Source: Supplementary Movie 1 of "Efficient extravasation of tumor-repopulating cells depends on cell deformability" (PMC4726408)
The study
The authors inject mouse B16 melanoma cells into transparent zebrafish embryos at 2 days post-fertilization and image how the cells behave at distant sites. They compare control cells grown on rigid plastic with tumor-repopulating cells (TRCs), a subpopulation selected by growing B16 cells for 5 days in soft (90 Pa) 3D fibrin gels.

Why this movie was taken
To follow TRCs in the tail of a living, anesthetized embryo over several hours at high resolution. Only TRCs are shown, with no control panel. Green: blood vessels (the endothelial reporter line Tg(fli1:EGFP)). Red: tumor cells (far-red fluorescent protein tfRFP). The related experiments inject cells into the pericardial space; the injection site for this movie is not stated separately. Confocal z-stacks, single view. The printed clock gives hours post injection (hpi), from 6 hpi to 14.5 hpi; the frame interval is not stated. White arrowheads were added by the authors to mark sites of interest. Scale bar 50 µm.

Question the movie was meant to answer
What do the tumor cells in the tail do over these hours, in position, shape and relation to the vessels?

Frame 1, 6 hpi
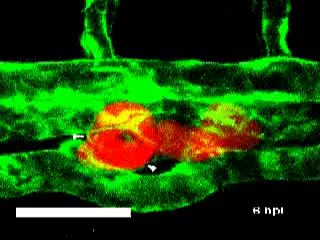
The scene is the tail circulation of a zebrafish embryo, with mouse B16 tumor-repopulating cells (TRCs) lodged in it. Endothelial cells carry fli1:EGFP. In this projected stack their walls lie over and under each lumen, so vessels show an EGFP haze, while spaces between vessels stay nearly EGFP-free. Two intersegmental vessels rise dorsally from what is probably the caudal artery, and the caudal vein and its plexus lie ventrally, a network of venous segments enclosing tissue meshes at this age [PMC10706262]. In zebrafish, arrested tumor cells can leave by invading through the wall or by endothelium growing over them [PMC4277486]. Cells selected in soft fibrin may deform readily, so the movie can test whether they stay, move along the vessel or exit.

At 6 hpi, several tfRFP-positive TRCs already form a compact cluster about 80 µm long between artery and ventral vein. The largest is rounded, about 30 µm across, wide enough to fill a small channel, and shows no long protrusion. An EGFP-positive rim borders much of it, which would fit a cell still inside a vessel pocket, though a projection cannot tell wrapping from stacking. The arrowheads mark the cluster's edges beside dark gaps with far less EGFP than the neighbouring vessels, so these gaps are probably tissue space into which cells could exit. The ventral vessel wall bows outward beneath the cells, possibly pushed by them, possibly normal plexus shape.

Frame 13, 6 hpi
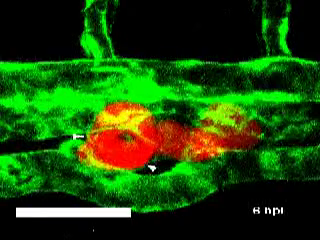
The TRCs and the vessels around them have not changed: every cell keeps its outline, contacts and position between the artery and the ventral vein. The clock also still reads 6 hpi, so this is almost certainly one time point held on screen. It therefore cannot show that the cells are arrested or firmly adherent, only that no biological time has been sampled yet.

The held view does sharpen one point about the starting state. A thin EGFP-positive line follows the border between the largest TRC and the cell dorsal to it, continuing obliquely over the tumor cells. This is probably an endothelial edge or process in close contact with them, which would fit a vessel wall draped over or running between the cells. The projection still cannot say which TRCs are on the luminal side, so whether any has begun to leave the vessel remains open.

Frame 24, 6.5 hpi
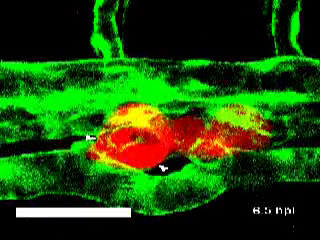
The TRCs stay lodged in the same place through this first real half hour, while their contacts with endothelium rearrange. The cluster moves about 4 µm along the tail, but the intersegmental vessels shift equally, so this is embryo drift or growth, not migration. The arrest is therefore probably real, through wedging, adhesion or both.

The largest TRC, smooth-faced at 6 hpi, now carries a curved EGFP-positive line across it, with a dimmer tfRFP region dorsal to that line. An endothelial process may be spreading over the cell, or the cell may be deforming against a wall it already touched; overlapping cells or a slightly different optical depth could give the same pattern. Farther along the cluster, a small ventral TRC has gained a clearer EGFP-positive rim, again suggesting close endothelial contact. Endothelial covering is a known route of tumor cell exit in zebrafish, but no TRC has visibly crossed the wall here, and the dark gap beneath the cluster persists.

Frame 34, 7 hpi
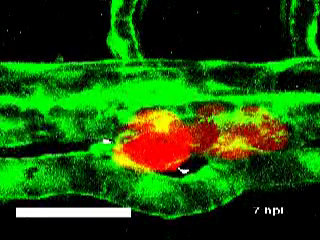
The largest TRC starts to push out at its ventral-tailward corner while the cluster stays lodged. A thin EGFP-positive line runs between this cell and the dark gap, and a small tfRFP-positive nub, reaching 2-3 µm past the line, now lies in the gap beside an arrowhead. The gap carries almost no EGFP, so it is probably tissue space, and the nub is the first candidate for a cell crossing its endothelial border. A process passing over that border at another depth would look the same.

The intersegmental vessels shift tailward by about 7.5 µm, so most of the cluster's movement is again embryo drift; its headward edge even falls back about 4 µm relative to them. The curved EGFP line and dim region across the largest TRC have gone, which weakens my earlier suggestion that endothelium was steadily spreading over it; the line was either transient or at another depth. EGFP still overlaps its headward-ventral margin, and a small endothelial loop sits at its headward-dorsal edge.

In the tailward group, a tfRFP-positive profile now occupies part of the dark gap beneath the artery and the end becomes rounder. Soft cells pressing into available space could explain this, but so could cells rotating through the stack. Exit is not demonstrated.

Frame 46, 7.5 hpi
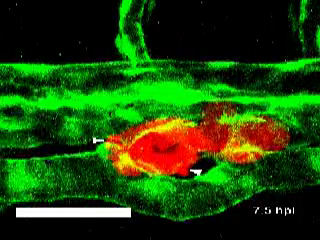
The largest TRC and its immediate neighbours become more protrusive while the cluster stays lodged. The vessels drift another 3-4 µm tailward, yet the cluster's headward edge moves the opposite way, so tumor material has extended roughly 7 µm headward relative to the vessels, ending in small, irregular lobes. At the ventral-tailward corner the nub has grown into a blunt point that gains about 2 µm in the dark gap. Its tfRFP is now equally strong on both sides of the thin EGFP line, and that line is weakening, which fits a cell pushing through an opening in endothelium better than one lying against an intact wall; overlap in depth remains possible. The arrowheads follow both sites, so they probably mark active protrusions rather than just cluster edges. Actin-driven extension or blebbing could produce them; the frames cannot distinguish these.

EGFP-positive lines now flank the largest TRC dorsally and ventrally, with tfRFP signal outside them headward. My last note was therefore too quick to discount endothelial wrapping, although separate cells overlapping in depth would look similar. Complete exit remains unproven. The dark patch within the cell could be its nucleus or a surface fold.

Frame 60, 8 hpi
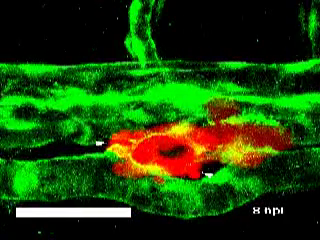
The largest TRC's pocket now opens into the dark gap beside it. The thin EGFP line that separated cell from gap is almost gone, and tfRFP runs without a break from the cell body into the ventral-tailward corner, so cell and gap share one EGFP-poor space. The border endothelium has probably parted or retracted around the corner that crossed it, which would put that corner outside the vessel; a wall slipping to another depth is the alternative. At the other site, the vessels drift about another 4 µm tailward while the headward lobes hold position, so these gain roughly that distance along the vessels, beside a slit with as little EGFP as the gap. Both fronts therefore face probable tissue space.

Elsewhere an EGFP line encircles the largest TRC, with tfRFP outside it headward and dorsally. A small tfRFP spot, about 4 µm wide, has also appeared beyond its ventral rim; a process past the wall, a bleb, a fragment or an overlapping neighbour would fit. The larger dark patch could be nucleus, vacuole or fold.

The rounded tailward TRCs flatten into a longer mass, leaving the small dorsal TRC more distinct. Complete exit remains unproven.

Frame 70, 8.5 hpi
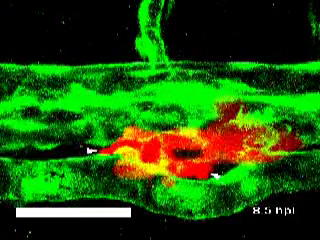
One TRC at the headward edge now sends out a tapered protrusion between the vessels. Its tip gains about 7 µm relative to the intersegmental vessel, which itself drifts about 4 µm tailward. The lobes have become a point wedged into the dark slit, and the tip carries tfRFP with little EGFP over it, strengthening the case for extravascular growth by at least this part of the cell. Actin-driven extension probably sustains it, although half-hour sampling could miss blebbing. The ventral corner only keeps pace with drift, so the advance is one-sided.

EGFP-positive bands now divide the largest TRC's former outline. One sets off a small headward profile; another lies dorsal to the ventral portion, so that this portion and the dark gap sit together beneath a new endothelial line. Endothelium may be closing behind the part that entered the gap, or dividing cells as they squeeze through; several stacked cells fit equally well, so my single-cell reading is less secure. The small ventral spot persists and drifts with the vessels, arguing against a fleeting bleb. EGFP strands also newly lace the tailward TRCs, suggesting closer endothelial contact or a depth change.

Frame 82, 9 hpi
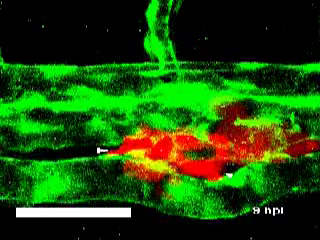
The TRCs stay lodged and the leading headward protrusion pauses. Its tip moves only with the vessels' 3-4 µm tailward drift, and the stalk behind it broadens, as if cell contents were moving into the extension; a neighbour sliding up behind would look similar. The ventral portion sharpens into a distinct cell wedged against an EGFP-positive wall. Its corner stays within about 1 µm of drift, so it is reshaping rather than advancing, and an EGFP line still runs dorsal to it. Beneath that line cell and dark gap share one nearly EGFP-free space, which fits a TRC lying in tissue between vessels. The farthest tailward TRC stretches about 3 µm beyond drift, reaching the field's edge.

Near the small ventral spot, faint tfRFP now extends several micrometres over the ventral vein. This could be a process entering or crossing above the vein, or fragments. EGFP now shows within the dark patch and wedges into the cluster's dorsal edge. The patch is therefore more likely a gap between TRCs than a nucleus, although a vessel above or below a vacuole could also supply that signal. Complete exit remains unproven.

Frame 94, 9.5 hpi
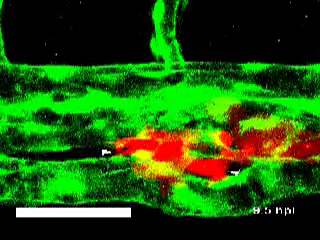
The TRC cluster is loosening into separate cells around an endothelial structure, and one of them now lies apart in its own space. A strong, continuous EGFP line separates the ventral TRC from the cells above and a wall bounds it below. Inside that border, cell and dark gap share one space with almost no EGFP, unlike the hazy vein beside it, so this TRC probably sits in tissue between vessels rather than in a channel. Since its corner first crossed an endothelial line at 7 hpi, the likeliest sequence is that it pushed through and endothelium closed behind it; a projection cannot exclude a cell moving in from another depth. Its tailward corner only follows the roughly 3 µm drift.

The cell dorsal to the dark patch has largely faded from view, and EGFP strands cross the enlarged opening, with a small rounded TRC on its tailward side. This supports a gap between cells over a nucleus, so the "largest TRC" of my early notes was probably several cells overlapping.

The headward front gains nothing clear relative to the vessels. Its pointed lower tip falls back 1-2 µm while a dorsal lobe comes level, so it becomes blunt and split, suggesting reorganization. The faint strand over the ventral vein persists.

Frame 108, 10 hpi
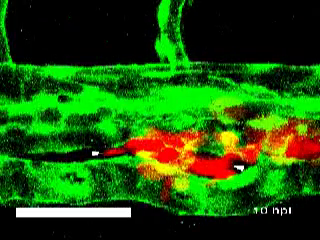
The leading headward TRC resumes protrusion, so the previous retraction was only a pause. A slender extension, about 3 µm thick and 10 µm long, now runs into the dark slit. Its tip gains about 7 µm relative to the intersegmental vessels, which drift about 2 µm tailward. The cell body stays behind, so the front is reaching ahead without carrying the cell along. Little EGFP covers the tip, consistent with growth in tissue space. The thin shape favours an actin-driven process over a round bleb, though actin is not labelled.

The EGFP line that set the ventral TRC apart is no longer continuous: its dorsal-tailward shoulder now bulges upward and abuts tfRFP-positive neighbours. My "pocket" was therefore less sealed than I suggested; the endothelial border either opened or lay at another depth. EGFP now overlaps almost all of the small rounded TRC beside the opening, fitting closer endothelial covering or stacking. The faint strand over the ventral vein persists, and complete exit remains unproven.

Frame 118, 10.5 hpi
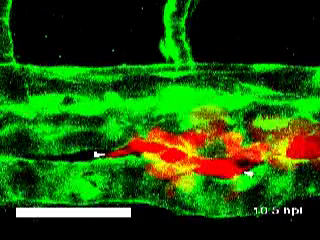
The TRCs consolidate at the headward front while the ventral cell pushes tailward. The leading protrusion's tip moves with the vessels' roughly 2 µm drift, so it gains almost nothing. Its stalk thickens into a wedge, probably as cytoplasm follows the process, but the cell body still does not advance. A thin EGFP-positive line now runs along the wedge's dorsal edge, so endothelium may border its base even though the tip looks bare.

The ventral TRC lengthens and flattens, its tailward corner gaining 2-3 µm beyond drift and narrowing the dark gap beside the vein wall. Just beneath that corner, a faint tfRFP patch appears over the vein for the first time. It could be the start of a process from this cell crossing the wall or passing over the vein, or the edge of another cell. The older strand over the vein, some 25 µm farther headward, shrinks to a spot, favouring a retractable process or fragment.

The small TRC by the opening loses most of its EGFP overlap, so the closer covering I suggested was transient or a depth effect. A dim dorsal tfRFP profile now lies about 10 µm farther headward, from cell movement or a changed optical depth. Complete exit remains unproven.

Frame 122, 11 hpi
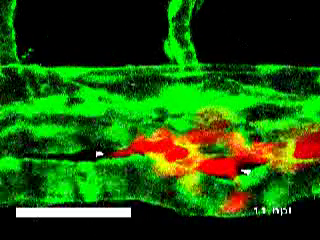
A tfRFP-positive body now lies over the ventral vein, joined to the ventral TRC by a dim neck. The faint patch of the last interval has become a bright body about 10 µm long near the vein's outer wall, and weak tfRFP runs without a clear break from it to the pointed lower tip of the ventral TRC, across the EGFP-positive vein wall. The simplest reading is that this TRC has pushed a narrow process through or past the wall and that its contents widen on the far side. A separate cell touching the tip, or one at another depth, would look much the same.

The same TRC gives up its tailward reach: its pointed corner has become a blunt face, pulled back about 5 µm relative to the vessels, which drift about 2 µm tailward. The dark gap reopens, so last interval's push into it was exploratory; actomyosin contraction without firm adhesion at that edge is a probable cause. The leading headward tip only follows drift.

Above, tfRFP profiles close over the opening, flattening it, and the EGFP line between the headward profiles largely disappears. Complete exit remains unproven.

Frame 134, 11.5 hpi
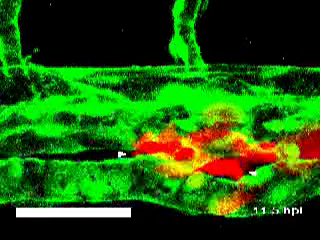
The leading headward TRC now withdraws its protrusion. Its tip pulls back 6-7 µm relative to the vessels, which drift roughly 2 µm tailward, while the cell body behind it mostly follows the drift. The process probed the space between the vessels without gaining enough adhesion to draw the cell forward. Actomyosin contraction after adhesion loss is a probable cause. The vacated slit stays open and low in EGFP, still fitting tissue space.

The ventral TRC tapers at its headward end, and its lower tailward face regains only about 1 µm beyond drift. Along the dorsal border of the gap, strong tfRFP reaches roughly 10 µm tailward of that face, with a dimmer stretch linking it to the cell. This may be an arm of the ventral TRC or a neighbour drawn down beside it.

The tfRFP body over the vein persists but lengthens obliquely, its centre shifting several micrometres headward against the drift. Its headward half now overlaps EGFP, suggesting endothelial contact or stacking, and a dim tfRFP neck still joins it to the ventral TRC's lower tip. Persistence of both body and neck argues against a freely flowing cell and favours an anchored process. Complete exit remains unproven.

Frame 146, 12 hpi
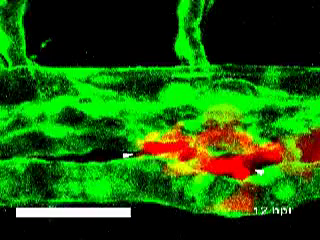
The ventral TRC fills more of its space between vessels while the headward front rests. The tfRFP along the dorsal border of the gap is now joined to this cell as a broad arm reaching about 10 µm past its lower face, and the EGFP that overlay this stretch half an hour ago has mostly gone. The cell may have pushed the arm between the endothelial borders, or a neighbour may have merged into the same space. The ventral TRC's headward taper becomes broad and its ventral corner rounds into a small lobe; its lower tailward face gains nothing beyond drift. The vessels drift about 2 µm tailward and the headward front only keeps pace, so the withdrawn protrusion has not regrown and the vacated slit stays open.

Around the opening, the dorsal tfRFP profiles form a nearly continuous arch with EGFP still inside, which would fit TRCs bending around an endothelial structure, or simply lying above and below it. The EGFP rim around the small headward profile breaks up, again showing how changeable these apparent enclosures are.

The tfRFP body over the vein becomes a compact wedge. Its narrow end meets the ventral TRC's lobe through a dim tfRFP neck crossing a thin EGFP line, so a link through the wall remains likely. Complete exit remains unproven.

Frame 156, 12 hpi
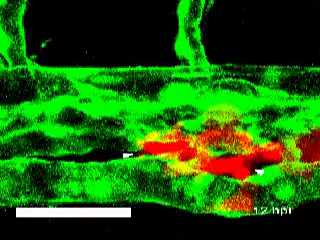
The TRCs and vessels have not changed: every tfRFP-positive cell keeps its outline and endothelial contacts, the intersegmental vessels show no drift, and the clock still reads 12 hpi. This is almost certainly the same time point held on screen, so it says nothing about whether the withdrawn headward protrusion stays retracted or the body over the vein has stopped moving.

The held view does help with the link through the vein wall. The ventral TRC's rounded lobe and the narrow end of the tfRFP body over the vein meet tip to tip, and dim tfRFP continues between them where EGFP overlaps. One cell constricted as it crosses the endothelium would look like this, and it is the simpler reading because the neck has now been present at three successive time points. Two cells touching opposite faces of the wall, or overlapping at different depths and blurred together, are not excluded. Crossing is therefore likely but not proven.

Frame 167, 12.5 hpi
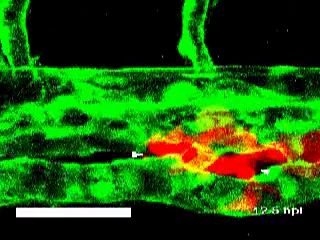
The TRCs stay lodged and keep changing shape instead of advancing. The headward front falls back another 2 µm or so relative to the vessels, which drift only 1-2 µm tailward, so its withdrawal is more than a brief pause. The ventral TRC regains a tapered headward end and keeps its tailward arm, and the space it occupies still carries almost no EGFP. EGFP-positive lines again outline the small headward profile and run under its neighbours to the ventral TRC, consistent with endothelial borders between cells, though these rims have come and gone before.

The tfRFP body over the vein changes most: its broad wedge narrows, and a second, dim arm now arches about 8-10 µm tailward beneath the ventral TRC. Both arms converge on the ventral TRC's lobe, where tfRFP continues across the EGFP-positive vein wall. This fits one cell sending branches over or into the vein from a single crossing point, now exploring tailward, although a body rotating through the stack could look similar.

Above, the EGFP-overlapped dorsal cap shifts headward against the drift, through cell movement or a depth change. Complete exit remains unproven.

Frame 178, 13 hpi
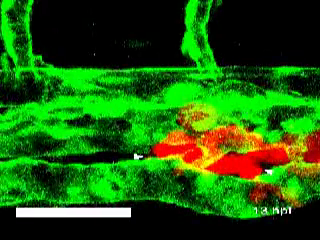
The TRCs at the cluster's edges are the mobile ones this half hour, while the core stays lodged. The dorsal cap separates into a rounded body about 17 µm long, shifted some 9 µm headward relative to the vessels, which drift about 1-2 µm tailward. This second headward step makes real cell movement likelier than a depth change. EGFP overlaps its tailward half most, so it may be moving along endothelium beneath the artery, by crawling or local flow, but which side of the wall it occupies is unknown.

Below the ventral TRC, tumor material over the vein swings the other way. The bright headward wedge shrinks to a short, dim stub, while the tailward arm lengthens to about the vein's outer wall, partly beneath EGFP. Stub and arm still meet at the ventral TRC's lobe through dim tfRFP, so the likeliest reading is one branched process withdrawing its headward branch as it extends the tailward one; rotation in depth is the alternative.

The ventral TRC lengthens by 1-2 µm within its EGFP-poor space, while tfRFP closes over more of the opening above. The leading front does not regrow. Complete exit remains unproven.

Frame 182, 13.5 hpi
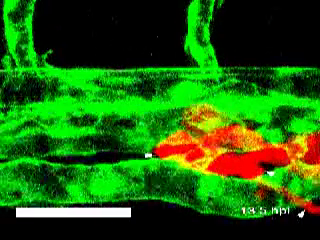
A TRC process now appears to extend beyond the ventral vein's outer wall. The dim tailward arm has become a continuous oblique streak about 38 µm long, running from the lower edge of the ventral TRC, over the vein and out to the field's edge. Its end advances at least 6 µm while the vessels drift only about 1 µm. The bright tip lies beyond the EGFP-positive wall in a region with almost no EGFP, and a new arrowhead marks it. A long process from the ventral TRC, passing through or across the vein into outer tissue, fits best, because this track has joined that cell since 11 hpi. It may be squeezing contents through narrow endothelial passages or skirting the vein at another depth. A second cell arriving outside the vein and overlapping in projection could look similar, and the field edge hides the rest. The headward stub has nearly gone.

The ventral TRC also fills most of its EGFP-poor space. The main cluster stays lodged: its headward front and dorsal cap only follow drift, so the cap's headward movement has stopped, and the ventral TRC's headward taper blunts. Complete exit is not yet shown.

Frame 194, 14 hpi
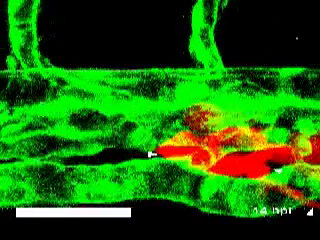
The endothelium around the lodged TRCs does most of the moving now. Headward of the cluster, vessel walls rearrange and the dark slit widens to about 6 µm at its tallest, while its far end narrows. Shifting plexus vessels or a depth change could explain this. The leading TRC's front stays within about 1 µm of the vessels' 2 µm tailward drift, so free space alone does not revive its protrusion.

The streak from the ventral TRC across the vein persists but shifts little beyond drift. Its portion over the vein stays bright, while the part beyond the outer wall looks smaller and dimmer, with an EGFP-overlapped stretch between. Its inner end still joins the ventral TRC's lower edge through dim tfRFP. One process constricted where it meets the endothelium fits; so do two overlapping cells. Exit has not visibly progressed, and the outer part may have thinned, retracted or left the field.

The ventral TRC lengthens about 2 µm and regains its headward taper. EGFP reappears inside the opening above and again outlines the small headward profile, which rounds up. The dorsal cap's tailward half fades beneath EGFP, through endothelial covering or depth change.

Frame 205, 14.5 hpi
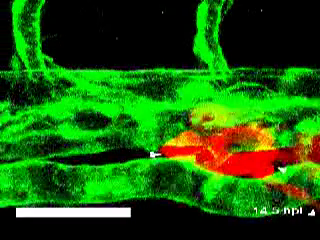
The TRCs end the series still at their lodging site, reshaping against endothelium rather than moving on. The headward front again only matches the vessels' 2 µm tailward drift, although the dark slit ahead remains open. The ventral TRC keeps its blunt tailward face and still fills most of its EGFP-poor space, but its upper tailward arm dims over several micrometres. The cell may have withdrawn or thinned that arm, or it may have belonged to an overlapping neighbour. The ventral TRC also abuts the small headward profile, whose EGFP outline breaks up again.

EGFP now covers nearly all of the dorsal cap, extending last interval's change and favouring endothelial covering, though depth could still explain it. Below, tfRFP forms a broader ring around an EGFP core, consistent with TRCs curved around endothelium.

The streak from the ventral TRC across the vein only drifts, and its part beyond the outer wall is fainter. Over 8.5 hours, then, the cluster does not travel, but two TRCs have probably entered tissue between vessels: one crossing an endothelial line at 7-9.5 hpi, the other advancing along the headward slit. Without optical sections, complete exit of a whole cell is likely for the ventral TRC but not demonstrated.

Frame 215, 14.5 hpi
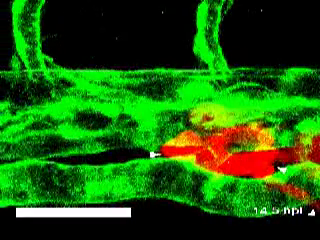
The TRCs and surrounding endothelium have not changed: every cell keeps its outline and contacts, the intersegmental vessels show no drift, and the clock still reads 14.5 hpi. This is almost certainly the final time point held on screen, so it adds nothing to the evidence for arrest or for the stalled crossing at the vein wall.

The held view does refine the last note. Thin EGFP-positive lines still run between the ventral TRC and the small headward profiles, so that border has thinned rather than clearly broken up. Endothelial processes may still separate these cells, though lines at another depth would look the same. The dorsal cap also keeps a small tfRFP-rich spot amid its EGFP overlap, so any covering could be incomplete. Without depth information, neither pattern shows which side of the vessel wall these cells occupy, and without a control panel, none of this behaviour can be called specific to TRCs.

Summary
TRCs stay at one lodging site in the tail, but some probably leave the vessel there, entering tissue between the vessels. The embryo drifts about 50 µm tailward, so movement must be judged against the intersegmental vessels. At 6 hpi the largest TRC lies behind an EGFP-positive border. At 7 hpi a nub crosses that line into a dark gap, the line nearly disappears by 8 hpi, and by 9.5 hpi a ventral TRC shares the gap while a new EGFP line separates it from the other cells. Headward, another TRC pushes about 21 µm along an EGFP-poor slit by 10.5 hpi, then pulls back. Actin-driven extension and actomyosin contraction probably power this cycle, though neither is labelled.

Retraction is incomplete. The span between the two marked fronts grows from about 30 µm at 6 hpi to 60 µm at 10.5 hpi, and remains about 52 µm at 14.5 hpi. From 11 hpi, dim tfRFP joins the ventral TRC to material over the ventral vein, which becomes a streak reaching beyond the vein's outer wall at 13.5 hpi.

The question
Position and shape are clear: the TRCs remain at one site, but change from a compact, rounded cluster (6 hpi) to protrusive (7.5-10.5 hpi), then to a partly retracted but still elongated group (12.5-14.5 hpi). In relation to the vessels, the marked fronts occupy spaces with almost no EGFP, unlike the hazy vessels beside them, so these parts are probably extravascular. The authors' caption likewise reads the marked sites as extravasation, at about 2.7 µm per hour. The frames show uneven progress: the headward front gains about 4.6 µm per hour until 10.5 hpi but only about 12 µm net over 8.5 hours. Other TRCs overlap EGFP throughout, and a projection cannot prove which side of a wall they occupy. Without controls, no behaviour is specific to TRCs.

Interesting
First, the ventral TRC appears to cross an endothelial line that then re-forms behind it. Invasion through the wall and endothelial covering are both known routes in zebrafish [PMC4277486], and here they may act together. The cell later fills more of its space, from about 80% at 10 hpi to over 90% from 13 hpi. Confidence is moderate; optical sections and dextran angiography would test whether the space is tissue.

Second, the same TRC seems to send a process across the ventral vein, first headward, then tailward past the outer wall. The dim link persists from 11 to 14.5 hpi, but two overlapping cells are possible, and the streak meets the field edge. Confidence is low to moderate. Sparse labelling, a nuclear marker and a wider field would settle it.

Third, EGFP progressively covers the dorsal TRC from 13.5 to 14.5 hpi, and tumor cells ring an EGFP-positive core. Endothelium may be enclosing TRCs while they bend around it. Confidence is low, since depth changes could mimic both; membrane-labelled endothelium would help.

